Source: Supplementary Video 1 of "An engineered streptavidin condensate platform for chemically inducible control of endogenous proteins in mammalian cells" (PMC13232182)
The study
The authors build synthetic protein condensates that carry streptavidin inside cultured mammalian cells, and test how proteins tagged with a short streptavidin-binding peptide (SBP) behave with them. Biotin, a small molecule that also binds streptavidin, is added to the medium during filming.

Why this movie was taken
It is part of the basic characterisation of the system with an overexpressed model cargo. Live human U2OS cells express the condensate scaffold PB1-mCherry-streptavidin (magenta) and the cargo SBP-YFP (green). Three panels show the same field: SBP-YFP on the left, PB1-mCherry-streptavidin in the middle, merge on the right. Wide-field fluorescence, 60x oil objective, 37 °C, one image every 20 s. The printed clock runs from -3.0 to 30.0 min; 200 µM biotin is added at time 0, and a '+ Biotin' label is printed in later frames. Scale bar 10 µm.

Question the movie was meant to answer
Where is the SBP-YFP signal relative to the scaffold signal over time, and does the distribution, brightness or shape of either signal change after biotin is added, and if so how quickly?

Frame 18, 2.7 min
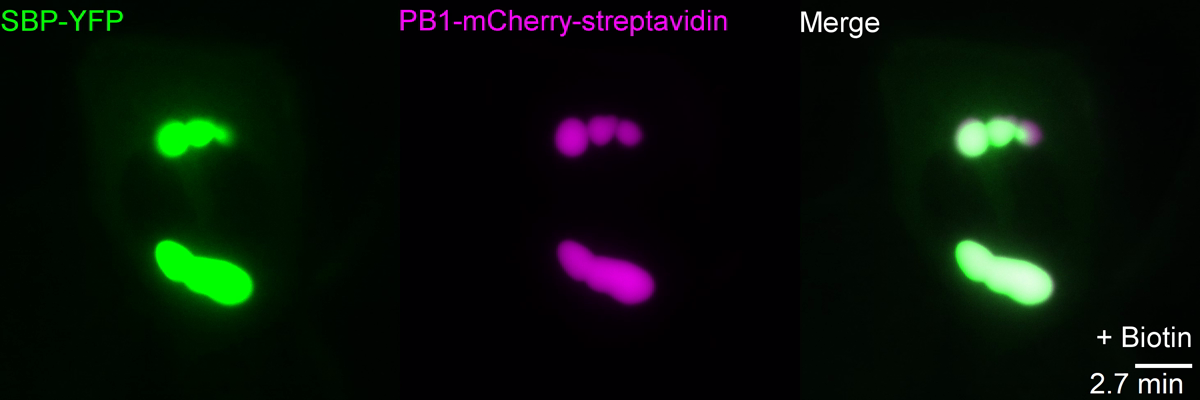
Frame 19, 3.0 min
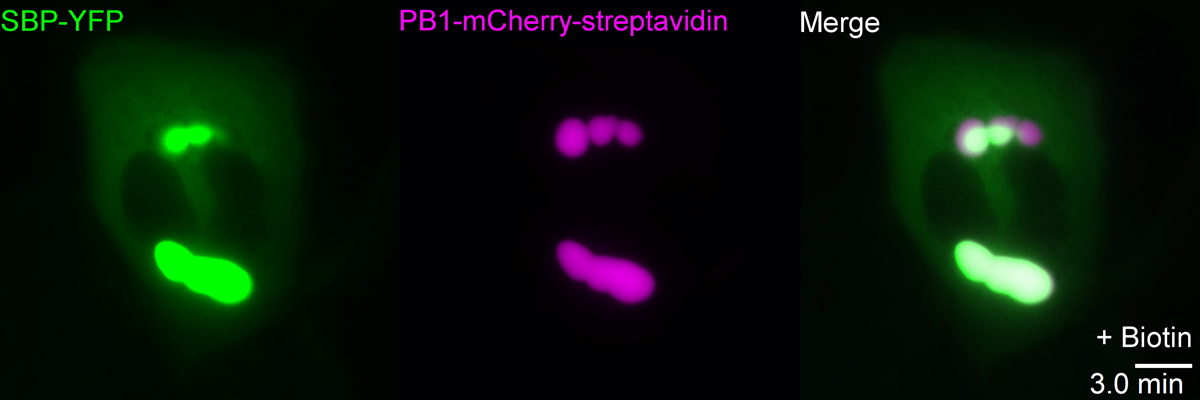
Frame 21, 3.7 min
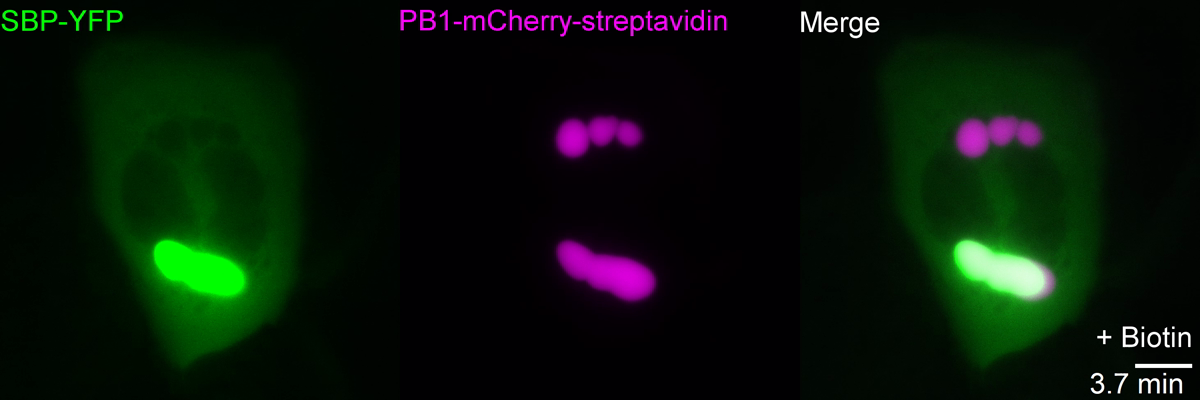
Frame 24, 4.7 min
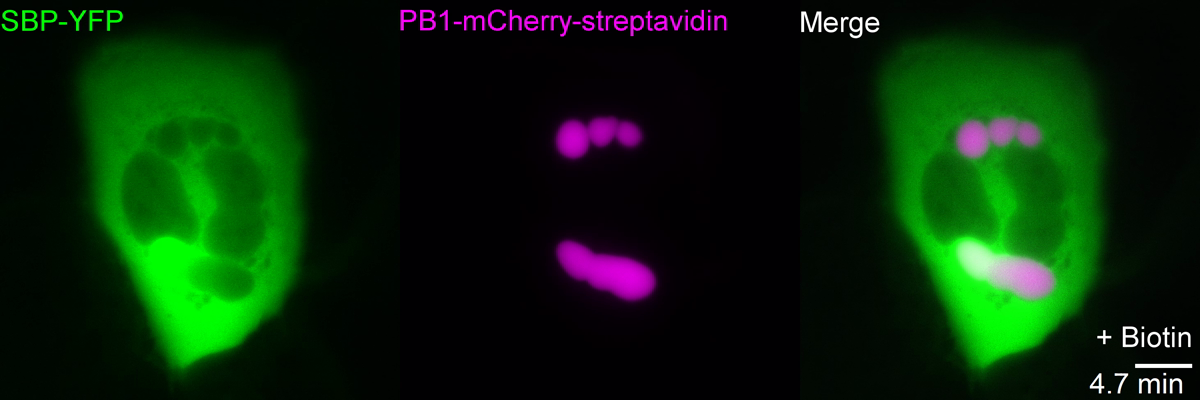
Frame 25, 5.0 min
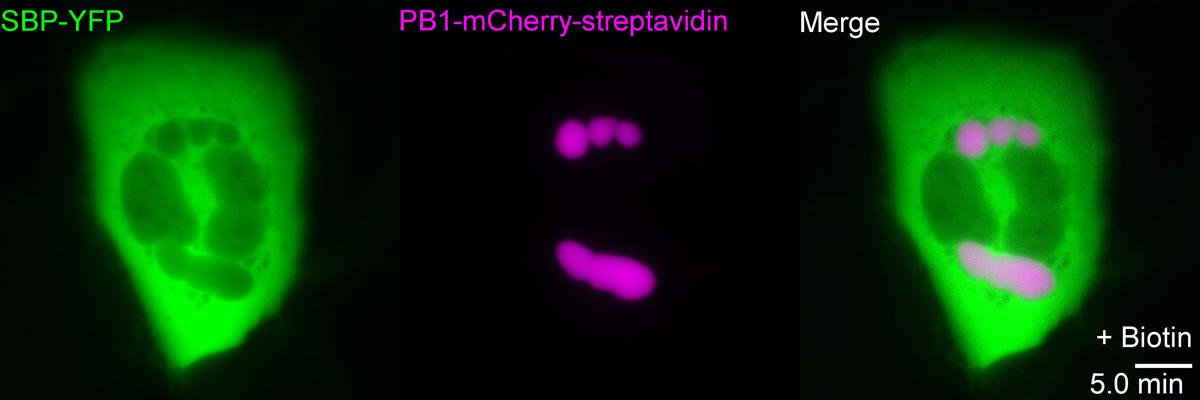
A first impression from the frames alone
Cytoplasmic cargo pauses and dips between the two release bursts, so freed cargo may be transiently recaptured by the other cluster. Seen: cytoplasmic SBP-YFP rises sharply to 3.0-3.3 min, is visibly dimmer over the far-end cytoplasm at 3.7 min, then rises much more by 4.3 min. During the dip the smaller cluster has finished and the larger one is only starting to unload. The tip near the larger cluster brightens, so simple spreading explains some of the dip, and nuclear entry may take a little. Inference: the still biotin-poor larger cluster may have had vacant SBP sites and absorbed some freed cargo, passing it from one condensate to the other. The YFP-saturated cluster would hide that gain.

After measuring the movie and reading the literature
Local cargo dip, mostly explained by spreading
In the one cell filmed, the far end dims briefly between two bursts of cargo release, yet total free cargo keeps rising, so most of the dimming fits cargo spreading through the cell; a little uptake by the second condensate can be neither shown nor excluded.

The one cell filmed holds two clusters of streptavidin condensates. After biotin the smaller, upper cluster unloads its SBP-YFP first and looks empty by 3.3 min; the larger unloads mainly from about 4 to 5 min. The first reader saw the cytoplasm dim between the bursts and suggested that the larger cluster had taken up freed cargo.

Recapture cannot be tested directly here: YFP is clipped inside the clusters and frames are 20 s apart. What can be tested is whether free cargo falls, and whether spreading is enough.

The dimming is real but local, 1 event in 1 cell. The far end falls from 52 to 41 grey levels between 3.3 and 3.7 min and recovers at 4.0 min. Summed outside the condensates, free YFP goes from 0.21 to 0.25, 0.27 and 0.42 of its final value at 3.0, 3.3, 3.7 and 4.0 min: a pause without a loss. That meets the refuting condition the first reader set, although release by the larger cluster could mask some uptake.

Spreading explains most of the dip. While the small cluster was emptying, the far end held more than the cell average; one frame after its supply ended it had dropped to 0.251 while the opposite tip doubled. After the second burst, with no loaded cluster left, the tip overshoots and relaxes in the same way, and so does cytoplasm near the large condensate in the KIF5B movie, where the far end itself shows no dip.

Some measurements go against spreading alone. A diffusion model in the cell outline with no sink predicts 0.284 at the far end, not 0.251: about 62% of the drop, and only with D at the grid limit. A sink at the large cluster improves that fit. The smaller cluster also carries about 37% of the scaffold, while only 25-28% of final cargo is free when it looks empty. But the previous interval fits best with no sink, the model errs by 0.011 to 0.092 in other frame pairs, and a sink improves the post-burst control too, where recapture is not expected. Nuclear entry supplies a little (0.007 of total). Minor recapture therefore stays at about 20%, undecided; as the main cause it is unlikely.

The paper shows this cell but skips 3.3-4.3 min and plots an averaged rise; its Supplementary Figs 1-4 show only before and after. The nearest opened paper, RELISR, empties one condensate while others stay. Seen: a local dip under a rising total. Inferred: diffusion as its main cause.

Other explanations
(a) Recapture as the main cause: about 5%. Against: no net fall, no local minimum at the cluster, and spreading alone gives over half the drop.
(b) Minor recapture hidden under net release: about 20%, undecided. For: the frame 20-21 fits improve with a sink in 1-D and 2-D and frame 18-19 slightly in 1-D (rms 0.032 to 0.0275); the small cluster holds about 37% of mCherry and 34-42% of YFP by indirect halo estimates, but only 25-28% of final cargo is free when it looks empty; the left-side contour of the large cluster grows 1011 to 1073 px at 245 grey, frames 16-20, which added cytosolic light could give (inference). Against: frames 19-20 fit best with no sink (1-D 0.0219, 0.061 with a strong one; 2-D 0.034 against 0.036 and 0.049); sink and release from the same place are degenerate; the large cluster's contours above 200 grey shrink overall (252 grey: 2900 to 2730 px, frames 14-20). The tip filling at 3.3 min does not prove cargo passed the cluster, because its right end was already eroding.
(c) Nuclear entry: contributes about 0.007 of total in that frame, minor.
(d) Focus, lamp or bleaching: under 3%; the tip brightens in the same frame and mCherry is flat.
(e) Loss of small-cluster glare: about 2.5 grey at the far end in a model, against a drop of about 10.

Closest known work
Nearest, opened: PMC12234719 (RELISR, passages): lighting one condensate empties it while two others stay unchanged and the cytosol brightens; differs in light trigger, and no dip or recapture in the passages read.
PMC13232182 (source, opened): same cell; averaged release only.
PMC3158749 (opened, passages): EYFP redistribution in mammalian cytoplasm by FRAP and simulation, simulated D 10-55 um2/s; same physics, different perturbation.
PMC12708715 (opened, passages): RUSH release is delayed when streptavidin sites are abundant; between cells, not condensates.
PMC4557296 (abstract only): rebinding at neighbouring chromatin sites.
Left as new: only the spatial detail of this one event; recapture would be new for this system but is not shown.

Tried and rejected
Rim-gain regression for the clipped large cluster: null frames scatter 0.89-1.31, uninformative. Mass balance: leaves a gap of roughly 10 points that depends on loading, display linearity and retained cargo. 1-D and 2-D diffusion with a sink at the large cluster: both prefer a sink for frames 20-21, neither does for 19-20, and the 2-D one also prefers it in a control without expected recapture. My earlier claims that spreading fully accounts for the dip and that cargo passes the large cluster were too strong and are withdrawn.

